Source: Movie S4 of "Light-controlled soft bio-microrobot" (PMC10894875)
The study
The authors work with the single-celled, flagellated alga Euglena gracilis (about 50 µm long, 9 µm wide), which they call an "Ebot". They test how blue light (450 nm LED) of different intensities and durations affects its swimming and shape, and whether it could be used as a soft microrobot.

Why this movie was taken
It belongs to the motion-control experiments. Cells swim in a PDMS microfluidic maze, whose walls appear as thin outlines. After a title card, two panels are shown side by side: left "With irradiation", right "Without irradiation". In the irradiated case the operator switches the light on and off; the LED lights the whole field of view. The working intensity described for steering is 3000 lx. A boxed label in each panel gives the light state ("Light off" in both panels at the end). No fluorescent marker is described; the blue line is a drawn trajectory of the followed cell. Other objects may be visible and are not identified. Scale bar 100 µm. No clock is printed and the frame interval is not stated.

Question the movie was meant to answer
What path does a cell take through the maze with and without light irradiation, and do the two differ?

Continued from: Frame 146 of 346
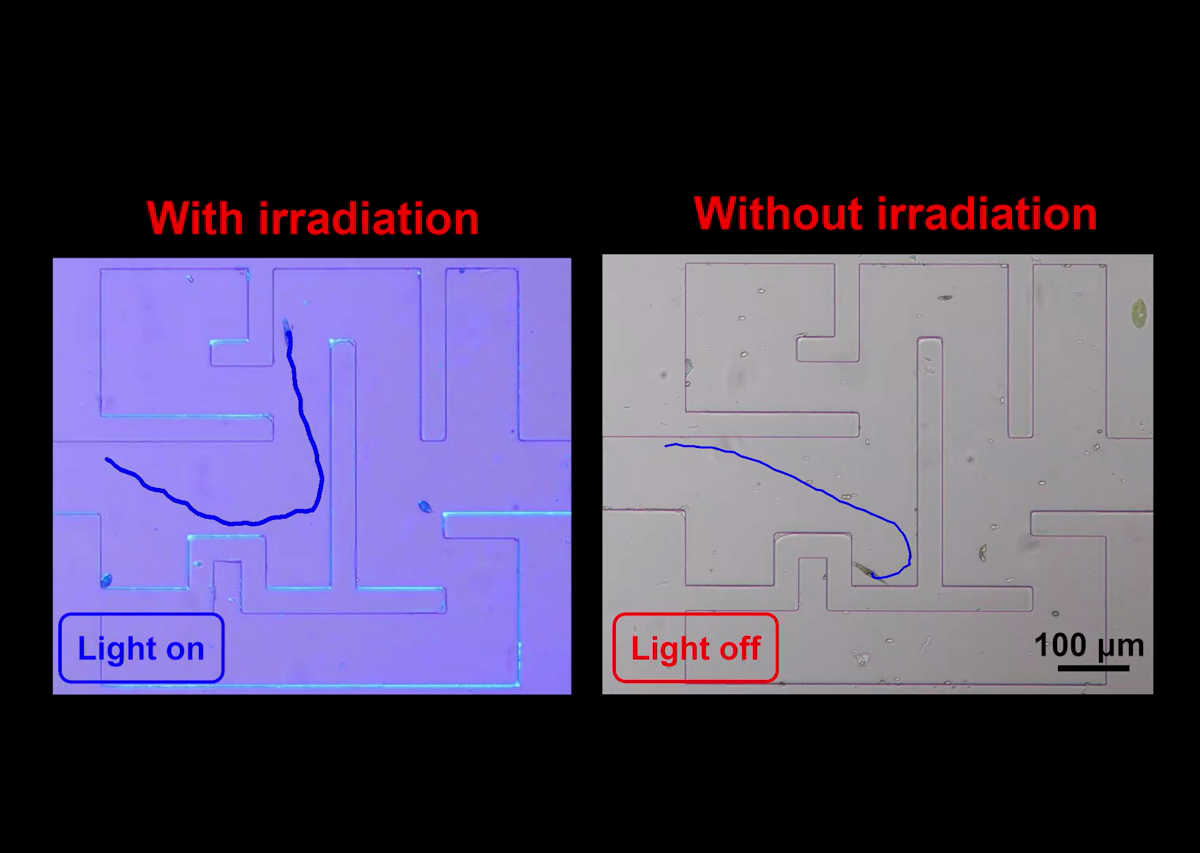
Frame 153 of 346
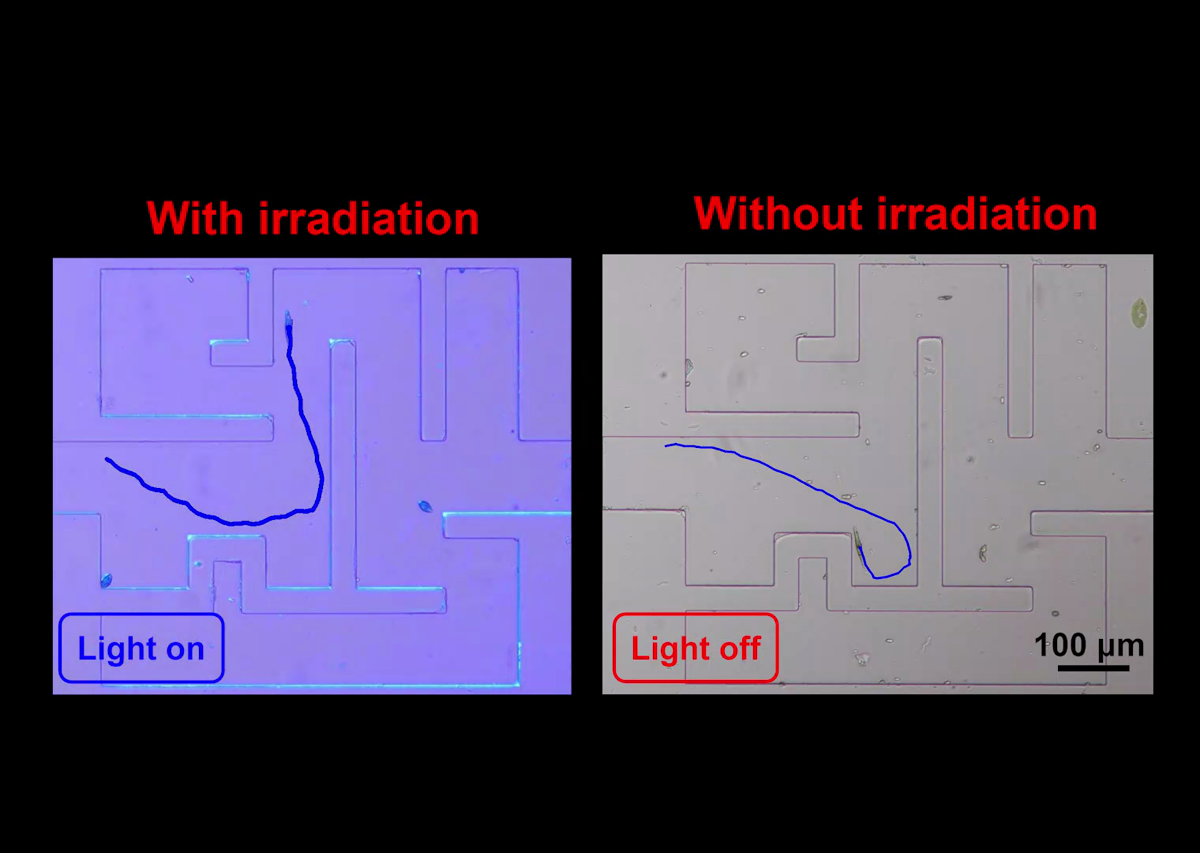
The irradiated *Euglena* has nearly stopped in open water soon after the second light step, the best sign so far of a light response. It gains only about 10 µm, nearly all in the first couple of frames, after cruising at about 5 µm per frame in the dark. The wall ahead is still some 60 µm off and the side wall about 20 µm away, so contact is a weaker explanation than at the barrier. Probably rising cAMP has changed the flagellar beat so that it no longer drives the cell forward. In other work strong blue light makes cells rotate on the spot (PMC5325543), but this body stays slender and upright, so it stalls without swinging round; rolling about its own axis cannot be resolved. This makes a light contribution to the first slowdown more plausible, though a spontaneous pause remains possible.

The unirradiated cell does the reverse: its front swings until the body lies almost along the small block's side, then it swims about 45 µm up to the block's upper corner. Once aligned, its thrust carries it along the wall, freeing it without light.

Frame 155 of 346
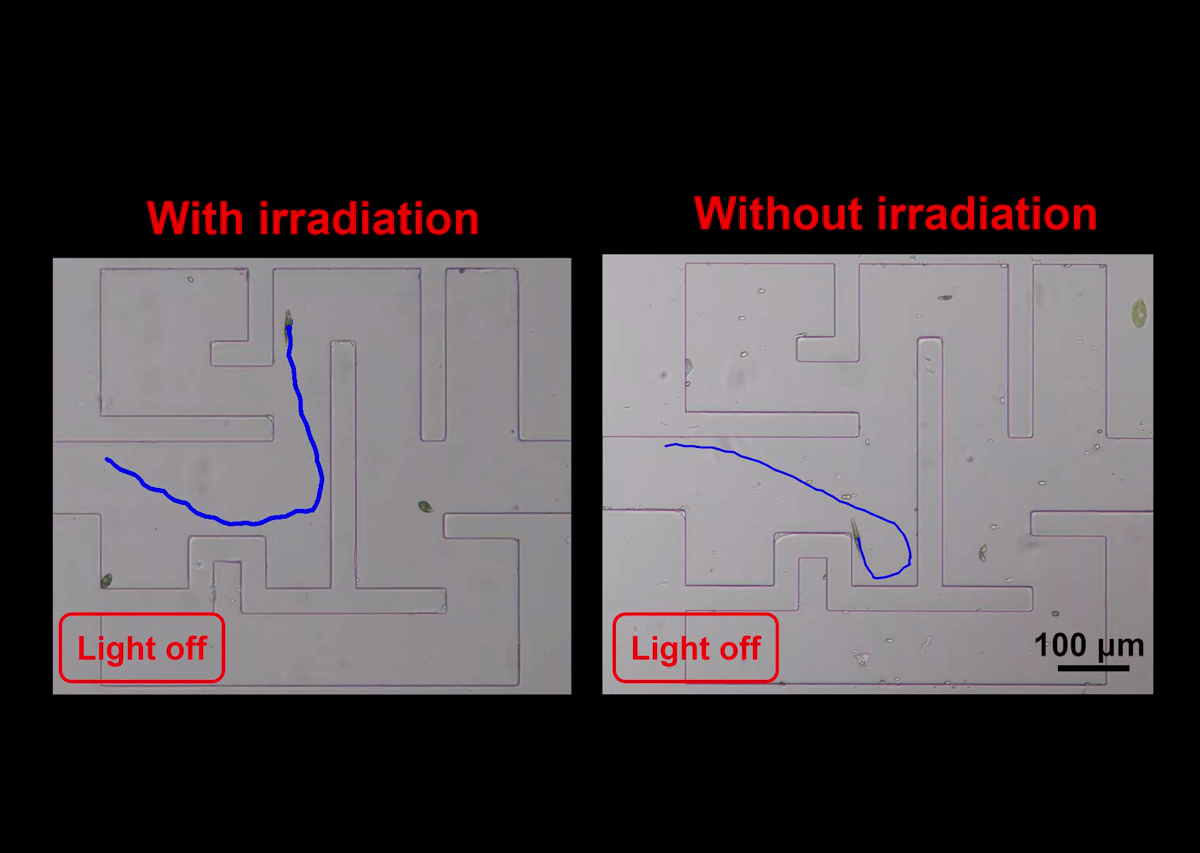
The irradiated *Euglena* is still held almost in place, although the blue light has just gone off. It gains at most a few µm, well below its dark cruising pace, with about 60 µm of open water still ahead. If the light caused this pause, its persistence fits a flagellar beat that does not reset at once, probably because cAMP made during the pulse has yet to be broken down. The drop in light could also start its own turning response, but no turn shows yet. The body stays slender and upright, so the slowdown still looks like a change in flagellar drive rather than pellicle rounding. The compact bodies nearby keep their shape and place; only their tint reverts.

The unirradiated cell swims on roughly 10 µm along the small block's side, and its front end now passes the upper corner into open water. The wall that trapped it has become a guide, with no light needed.

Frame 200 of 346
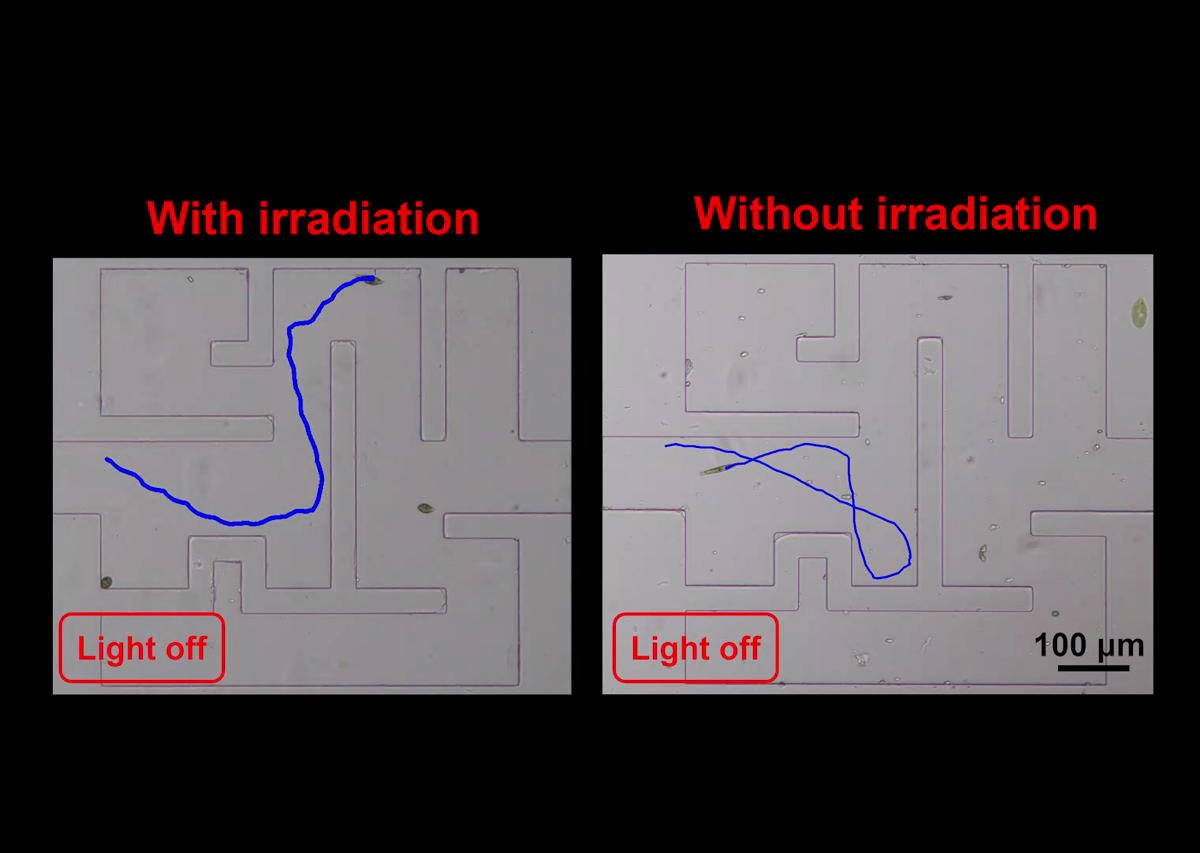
The irradiated *Euglena* turns in open water and swims off, in the dark throughout. First it makes no headway for about twelve frames after light-off. During the first eight the whole body slips back roughly 10 µm while tilting about 20°, so forward drive is lost or briefly reversed rather than merely weak. It then swings to roughly 45° from its old heading and regains about 4-5 µm per frame. With the wall ahead still some 60-70 µm away, contact is a poor explanation. Other work reports brief freezing when strong blue light ends (PMC5325543), so the light-off step may hold the cell as much as leftover cAMP does. The first pulse also preceded a stall, turn and recovery, but that turn went left and this one right. Light may therefore prompt reorientation without setting direction, perhaps because the outcome depends on roll phase. In the dark the front half then fills out and the cell looks shorter, probably a mild pellicle-driven change. Its later levelling along the top wall is probably wall alignment.

The unirradiated cell leaves the small block at about 6-7 µm per frame, nearly meets the divider above, turns sharply and curves back toward the entrance. Walls have sent it back, while the irradiated cell has passed over the central barrier.

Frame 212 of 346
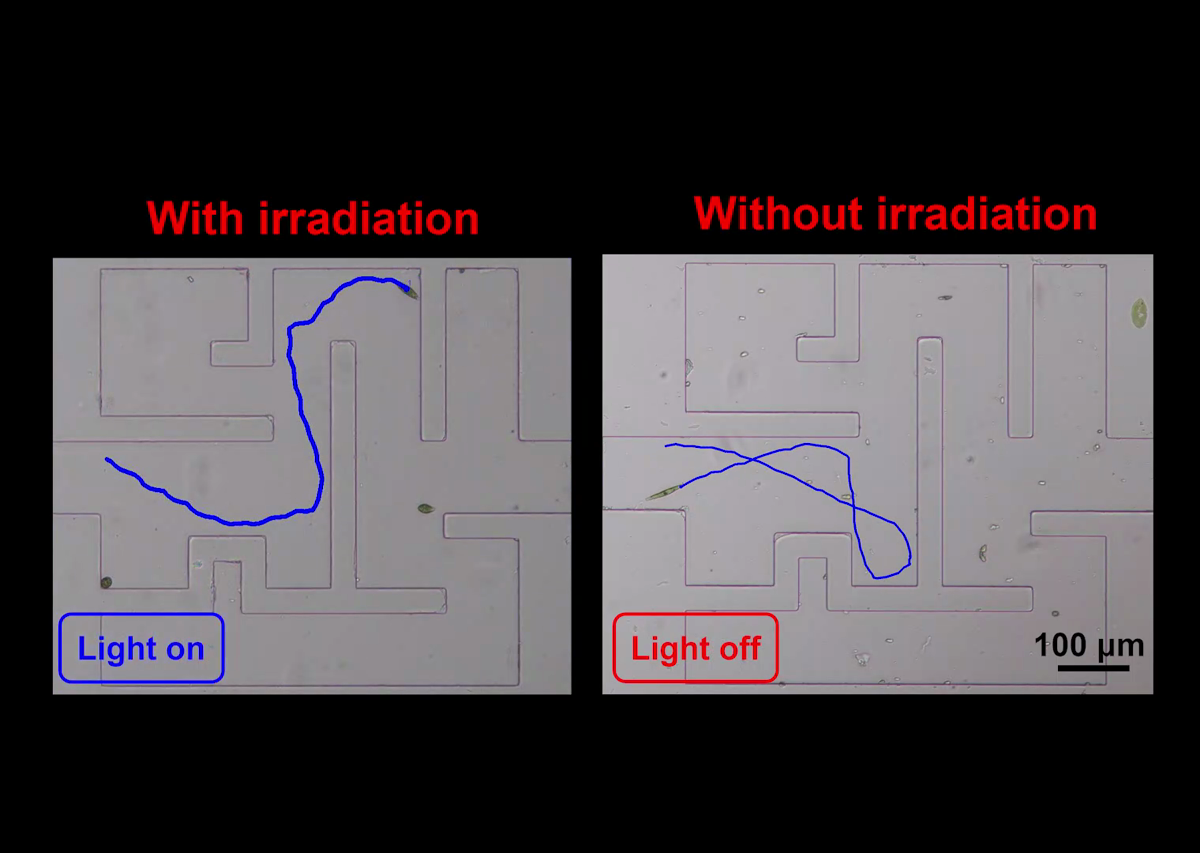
The irradiated *Euglena* makes another turn while still in the dark, so this one is not a prompt response to a new light pulse. It runs level beneath the top wall, then its front end swings to about 35° downward as it nears the corner with the hanging divider, and it covers some 50 µm at its cruising pace of 4-5 µm per frame. Unlike the turn after the second pulse, this one has no stall, and the cell stays a spindle, though fuller in front than earlier. Probably the nearby walls or spontaneous drift redirected it while the flagellum kept its forward beat. The label switches to "on" only at the end, but the field shows no clear LED tint yet, so no third response can be judged. The divider now lies only a few µm from the front end, making this a poorer test than the second pulse.

The unirradiated cell swims steadily at 6-7 µm per frame and returns to the entrance corridor, past its starting point. Its motor works well; without redirection, it has made no net progress through the maze.

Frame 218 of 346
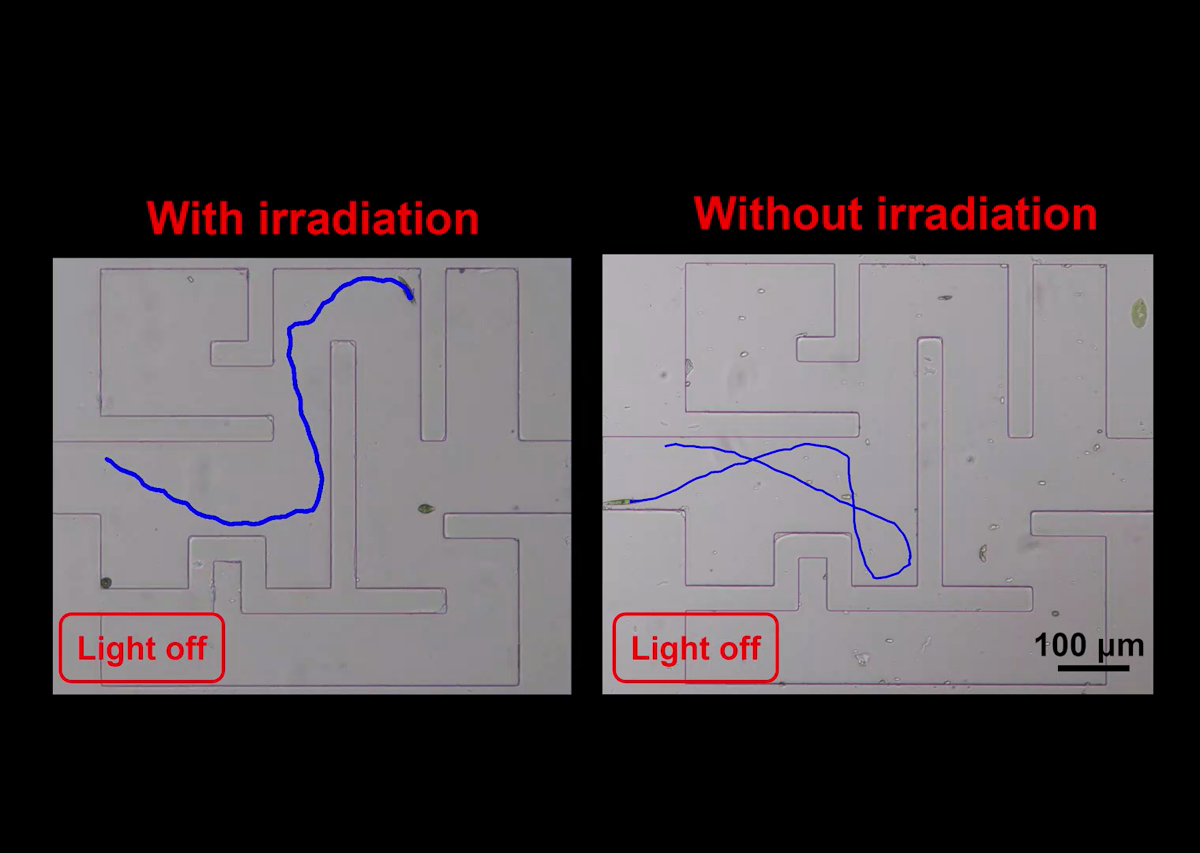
The irradiated *Euglena* stops gaining ground beside the hanging divider during its third blue-light pulse, and is pushed or drawn back as the pulse ends. The body swings some 25-30° more steeply down, most of it by the first lit frame, and moves roughly 20 µm with its front within 2-4 µm of the divider. Then, at light-off, the whole cell slips back about 10 µm and loses a few degrees of the swing, without rounding up. A similar backward slip followed the second pulse, so both may mark the loss of the flagellum's forward pull. Slowing has now accompanied all three pulses, which strengthens the idea that photoactivated cyclase raises cAMP and alters that drive. But the turn had begun in the dark and the front is almost touching the divider, so wall alignment could explain the swing and some of the drag, and rebound could explain some of the slip. The compact bodies do not move or change shape, so illumination alone does not mobilise them.

The unirradiated cell swims about 60 µm farther, levelling parallel to the nearby lower wall of the entrance corridor until its front reaches the edge of view. With its flagellar drive intact, it is heading back the way it came.

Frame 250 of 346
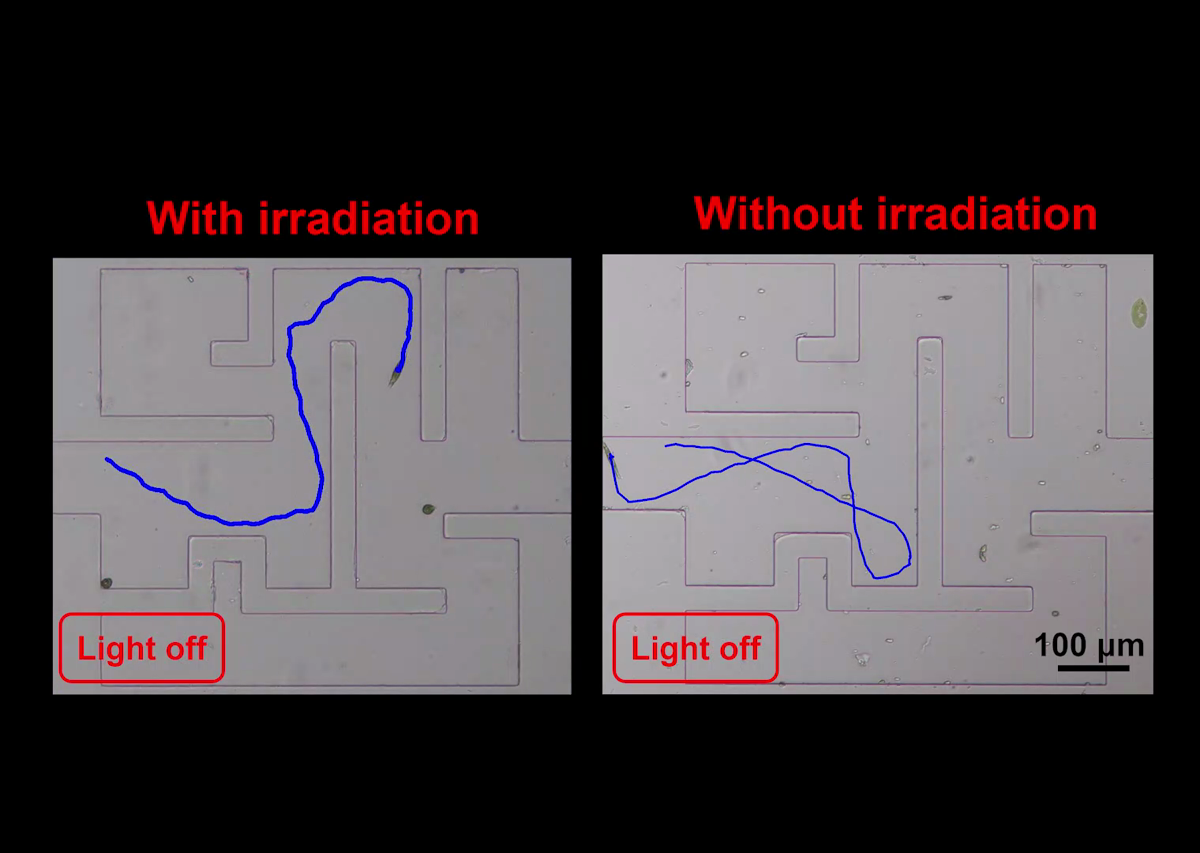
The irradiated *Euglena* recovers its forward drive in the dark and swims into the passage between the hanging divider and the central barrier. It makes no headway for about five or six frames after light-off, slipping back a few µm more, then pivots until its slender body lies along the divider, and finally resumes about 5 µm per frame, curving away from that wall. This again resembles the second pulse: stall, reorientation, recovery. Probably cAMP decays and the flagellum returns to its cruising beat, though the divider may have set the heading.

The unirradiated cell does not leave by the entrance. It first pivots almost in place, close above the corridor's lower wall and with no wall visible ahead, swinging its front about 90° upward, then crosses to the corridor's upper wall and stalls front-first. Spontaneous turning is possible, as are the nearby wall or an obstacle out of view; either way, stalls and turns need no light.

The compact body near the right-hand passage goes from lemon-shaped to nearly round in the dark, perhaps pellicle-driven rounding or tilting end-on, so it is probably a living cell.

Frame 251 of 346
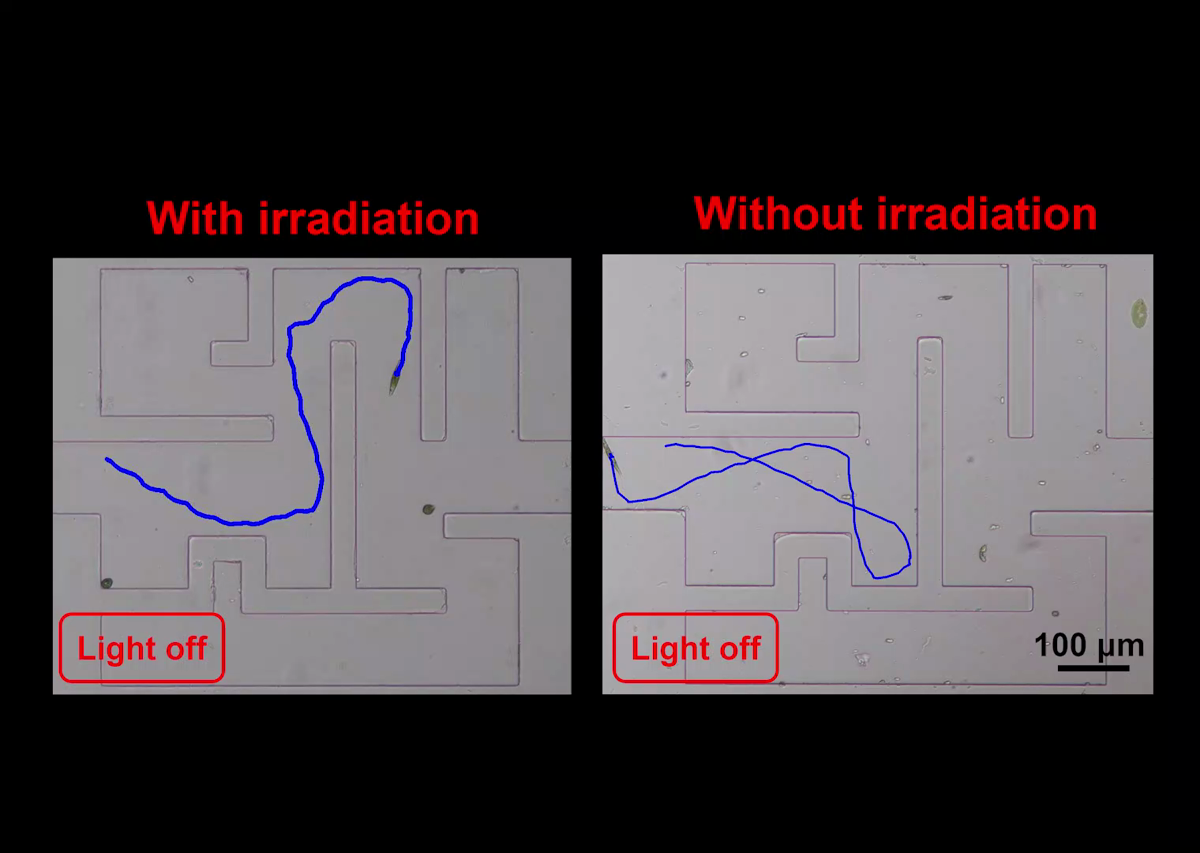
The irradiated-side *Euglena* is still cruising in the dark, its flagellum driving it a few µm farther down the passage between the hanging divider and the central barrier, consistent with its recovered pace. Its body stays slender and keeps its slant away from the divider, so this single step adds no turn, stall or pellicle rounding. The faint background shift comes with no light-on label and is probably a video effect, so I would not read it as a fourth pulse. The steady swimming supports the view that the effect of the third pulse has passed.

The unirradiated cell remains stalled with its front end against the entrance corridor's upper wall, neither advancing nor visibly pivoting. Its flagellum may still be pushing against the wall, as probably happened in the corner earlier, but the flagellum is not resolved and a pause in beating is also possible.

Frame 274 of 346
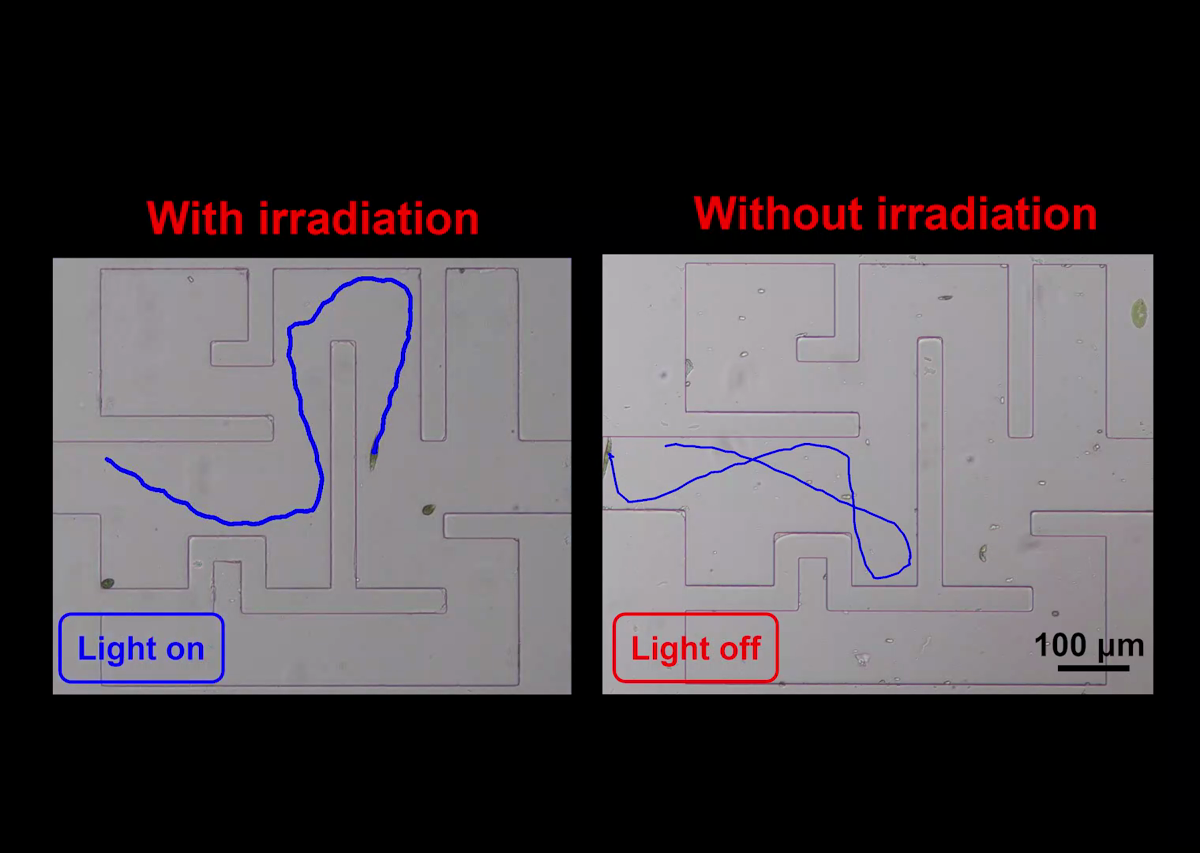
The irradiated *Euglena* keeps a steady cruising beat in the dark, which carries it about 115 µm at roughly 5 µm per frame past the lower tip of the hanging divider. Its slender body rocks and its track undulates only slightly, as expected for helical rolling, with no stall or rounding. It slants toward the central barrier, now about 25 µm to its side, while the opposite side has become open water leading to the right-hand passage. The label turns "on" only in the latest frame, without a clear LED tint, so the fourth pulse cannot yet have produced a response. With no wall close ahead, a prompt stall would again be hard to blame on contact.

The unirradiated cell gains almost no ground but pivots from a slant to nearly upright, its front still at the corridor's upper wall. This favours a flagellum still beating against the wall over the pause I had left open, although passive drift could also rotate the cell.

